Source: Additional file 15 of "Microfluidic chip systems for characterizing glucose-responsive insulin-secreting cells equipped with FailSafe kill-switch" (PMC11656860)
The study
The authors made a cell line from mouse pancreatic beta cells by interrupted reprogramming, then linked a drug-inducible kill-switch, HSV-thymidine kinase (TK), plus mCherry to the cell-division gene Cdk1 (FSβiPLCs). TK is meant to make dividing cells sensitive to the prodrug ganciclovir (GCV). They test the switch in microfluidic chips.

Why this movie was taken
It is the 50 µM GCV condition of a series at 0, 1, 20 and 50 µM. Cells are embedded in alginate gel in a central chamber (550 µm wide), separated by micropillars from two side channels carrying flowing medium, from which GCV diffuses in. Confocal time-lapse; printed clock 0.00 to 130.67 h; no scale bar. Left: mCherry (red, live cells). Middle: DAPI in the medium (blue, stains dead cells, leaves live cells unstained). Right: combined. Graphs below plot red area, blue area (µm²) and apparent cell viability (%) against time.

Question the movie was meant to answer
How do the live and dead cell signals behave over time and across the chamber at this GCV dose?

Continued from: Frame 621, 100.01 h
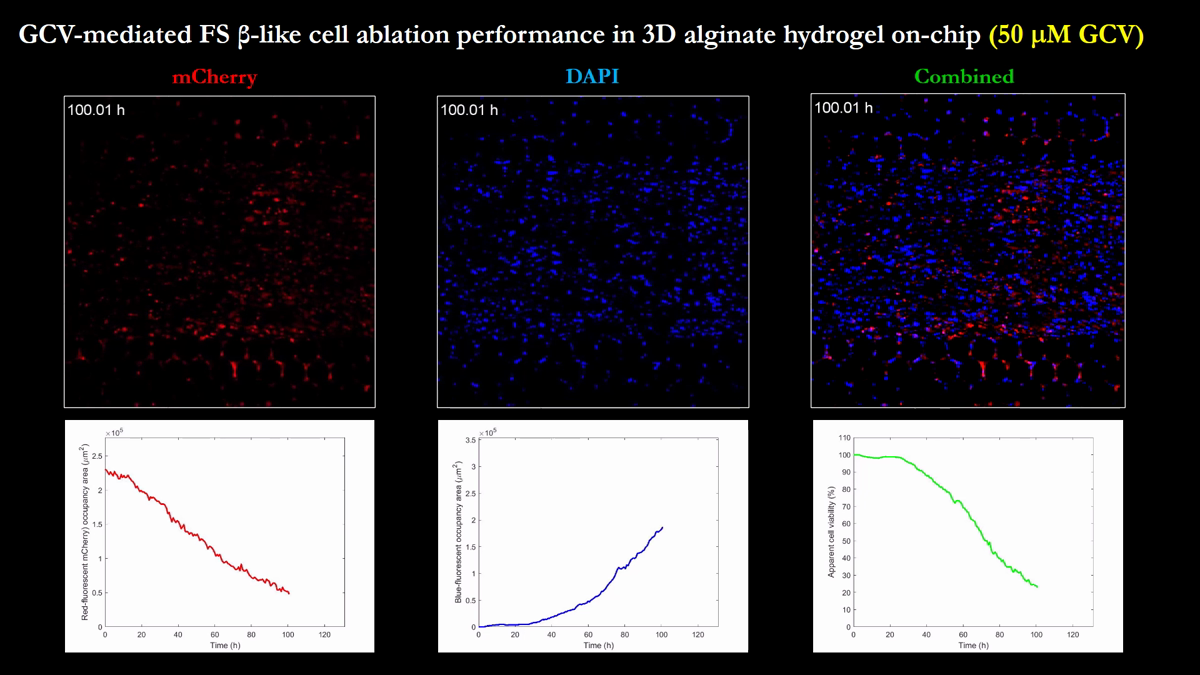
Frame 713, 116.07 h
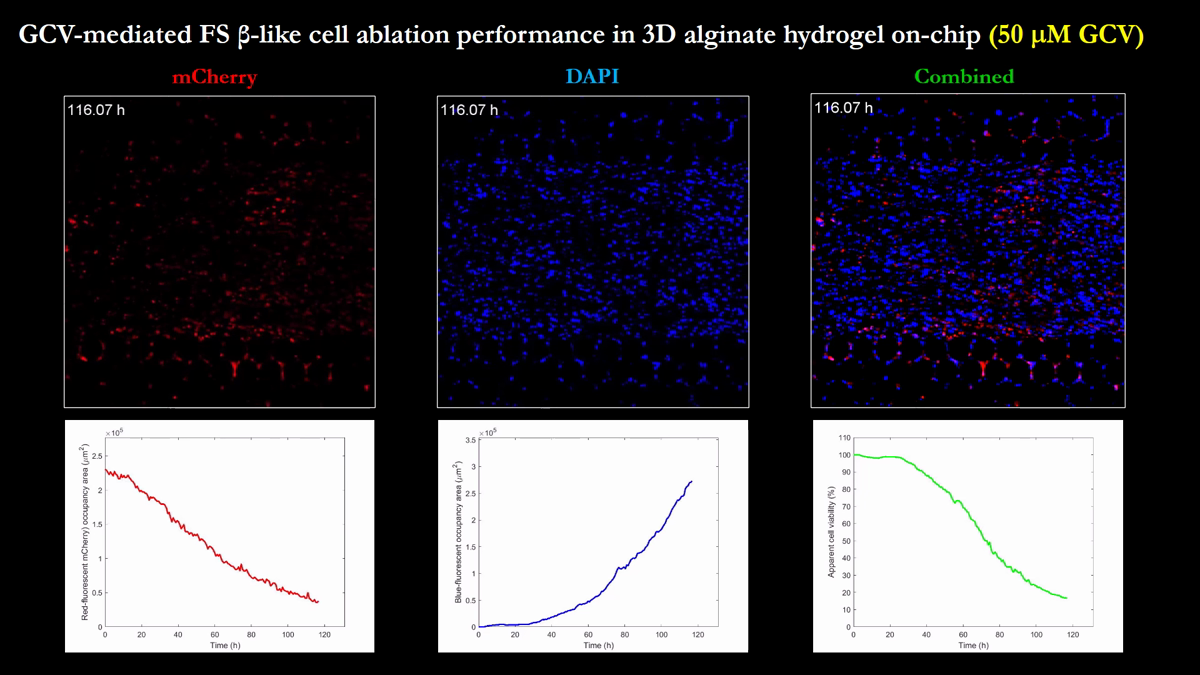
Dead-cell signal is building faster again, so I was too quick at 100 h to say that killing had stopped accelerating. DAPI area rises from about 1.85 to 2.7 × 10⁵ µm², roughly 1.5 times the previous rate, while mCherry area falls only from 0.5 to about 0.38 × 10⁵, another quarter of what remained.

That dead area now exceeds the roughly 2.3 × 10⁵ µm² of mCherry at the start, although a nucleus is smaller than its cell. Part of the excess is cells that the creeping gel has carried in from beyond the crowded end. The rest may come from cells too dim to count at first, cells born since, or dead nuclei swelling or binding more dye. It cannot be read as a death count.

Apparent viability slips to about 17%, but a simple area ratio gives about 12%, so my earlier formula no longer fits well. The inner cluster is thinning, and more than half of the remaining mCherry patches in the pillar gaps now overlap DAPI. A few of the brightest gap cells still largely exclude the dye beside the medium, perhaps because they cycle slowly. No stable resistant plateau has appeared yet.

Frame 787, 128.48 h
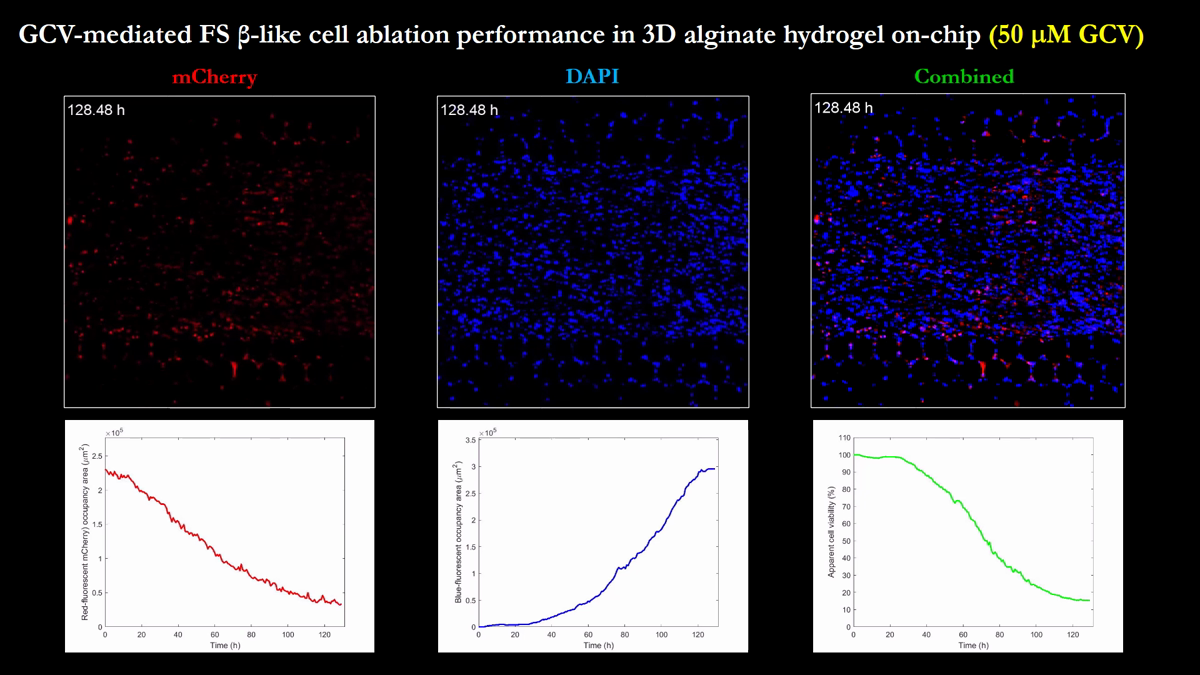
The population is approaching the end of its killable pool, or at least of what the plotted measure registers. Plotted DAPI area climbs to about 2.9 × 10⁵ µm² by 121 h, then almost levels off, and apparent viability flattens near 15–16%. The DAPI images do not level in the same way: stained area in them grows by roughly another 15% between 121 and 128 h. Nuclei may still be rupturing, brightening or arriving with the gel, so the flat curve is not by itself evidence that no damaged cells remain.

mCherry area drifts down to about 0.33 × 10⁵ µm² with jitter, so a slow loss may continue. The residue lies in the inner cluster, along one inner edge and in nearby pillar gaps. Nearly three quarters of these mCherry patches also overlap DAPI. In the crowded chamber about half would do so by chance, but in the flanks the overlap is well above chance, so much of the final 15% is not survivors.

My slow-cycling explanation for the bright gap cells now looks too simple, because Cdk1-linked mCherry should be low in resting cells; long-lived mCherry, arrest with Cdk1 still expressed, or defective TK are alternatives. Regrowth after GCV removal would test which remain viable.

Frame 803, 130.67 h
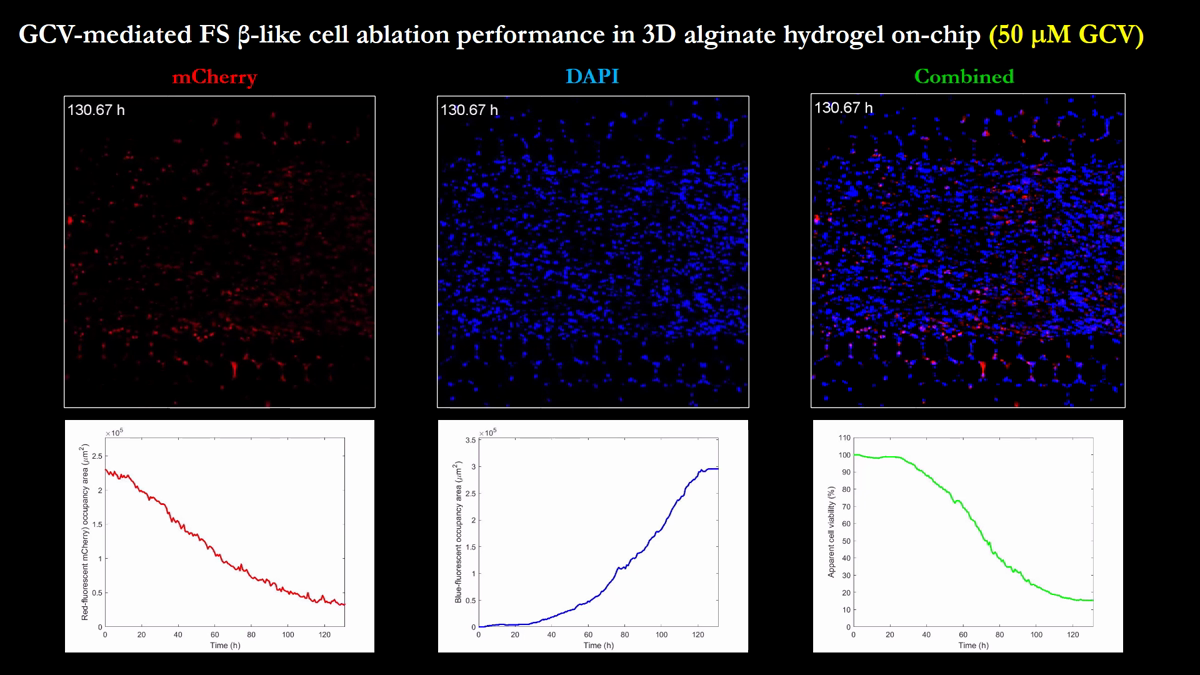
The population is close to its end state by the plotted measures. Over these last 2 h almost no cell visibly switches from mCherry to DAPI, plotted DAPI area stays near 2.95 × 10⁵ µm², and apparent viability holds at about 15%. Stained area in the DAPI images still creeps up by a few per cent, as it has since the curve flattened near 121 h, so a limit of the measurement is at least as likely as depletion of rupturing cells.

mCherry area stays near 0.32 × 10⁵ µm², about a seventh of its starting value, in the same inner cluster, inner edge and pillar gaps. Its ratio to total signal area is nearer 10% than the plotted 15%. About three quarters or more of the remaining patches overlap DAPI, so few can be called survivors from these frames.

The gel has by now carried midline cells roughly 200 µm along the chamber. About a quarter of the stained area lies in gel that began beyond the crowded end, so the final DAPI total includes cells not in view at 0 h.

Across the movie, death began after about a day and spread throughout the chamber without an inward front, consistent with cell-cycle-dependent killing. The movie cannot show whether any remaining cell could divide again.

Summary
FSβiPLCs couple TK and mCherry to Cdk1, so cycling cells should phosphorylate GCV, build it into new DNA and die after replication fails. At 0 h, mCherry-positive cells filled the chamber and pillar gaps with no DAPI-stained nuclei. By 17.52 h only scattered nuclei were stained, yet plotted mCherry area had already slipped from about 2.3 to 2.05 × 10⁵ µm². Apparent viability stayed near 98–99% until about 25 h, then fell to 58% at 67.16 h, 50% near 72 h, 23% at 100.01 h and about 15–16% from roughly 121 h. Plotted DAPI area rose to about 2.95 × 10⁵ µm² before levelling, while mCherry area fell to about 0.32 × 10⁵. The day-long lag and gradual loss fit an unsynchronised population entering S phase at different times, although this movie shows neither DNA synthesis nor GCV. Dead cells stayed in the gel, so DAPI largely recorded cumulative death. The gel itself crept toward the sparser end, carrying live and dead cells up to about 200 µm at the midline while gap cells stayed put.

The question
The movie answers the question clearly for the signals and partly for what they mean. mCherry declines from the first day, whereas DAPI climbs only after about 25–30 h and its curve levels near 121 h (17.52, 67.16 and 130.67 h), although stained area in the images grows about a fifth more after that. Across the chamber, death is scattered: DAPI is denser at the crowded end at 67.16 h, then more even by 100.01 h, with no front moving inward from the flanks. That argues against GCV supply limiting killing. In the series' 0 µM movie viability stays near 97% or above, and the fall begins later at lower doses (about 45–50 h at 20 µM, 75–80 h at 1 µM). Most death here is therefore probably GCV-driven, with dose as well as cell-cycle timing setting the lag. The plotted areas should not be compared between doses, because the 0 µM plot is about tenfold lower although its cells cover more of the field. The movie cannot show that residual cells are viable, since most residual patches overlap DAPI.

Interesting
1. mCherry falls before DAPI rises (17.52–34.31 h), and after 67 h only about a fifth of newly stained nuclei had detectable mCherry 5 h earlier. Cells may shrink or lower Cdk1 expression before rupture. The 0 and 20 µM movies lack the early drop, so bleaching is an unlikely main cause, but focus could contribute. The loss is clear, its cause uncertain. Test with a constitutive reporter and a caspase sensor.

2. Bright cells persist in one flank's pillar gaps beside the medium (67.16–130.67 h), though most gain DAPI overlap. They may be arrested with Cdk1 still expressed, lack working TK or retain stable mCherry. Persistence is clear, resistance is a guess. Test with EdU labelling, TK sequencing and regrowth after GCV withdrawal.

3. Final DAPI area exceeds starting mCherry area, although nuclei are smaller than cells. About a quarter of the stained area lies in gel carried in from beyond the crowded end, which probably explains part of the excess. Dim cells, divisions, swollen nuclei or rising dye signal could explain the rest. I am confident in the mismatch and the inflow, not in the remainder. Anchor the gel, count nuclei in 3D with a permanent nuclear label and track divisions.

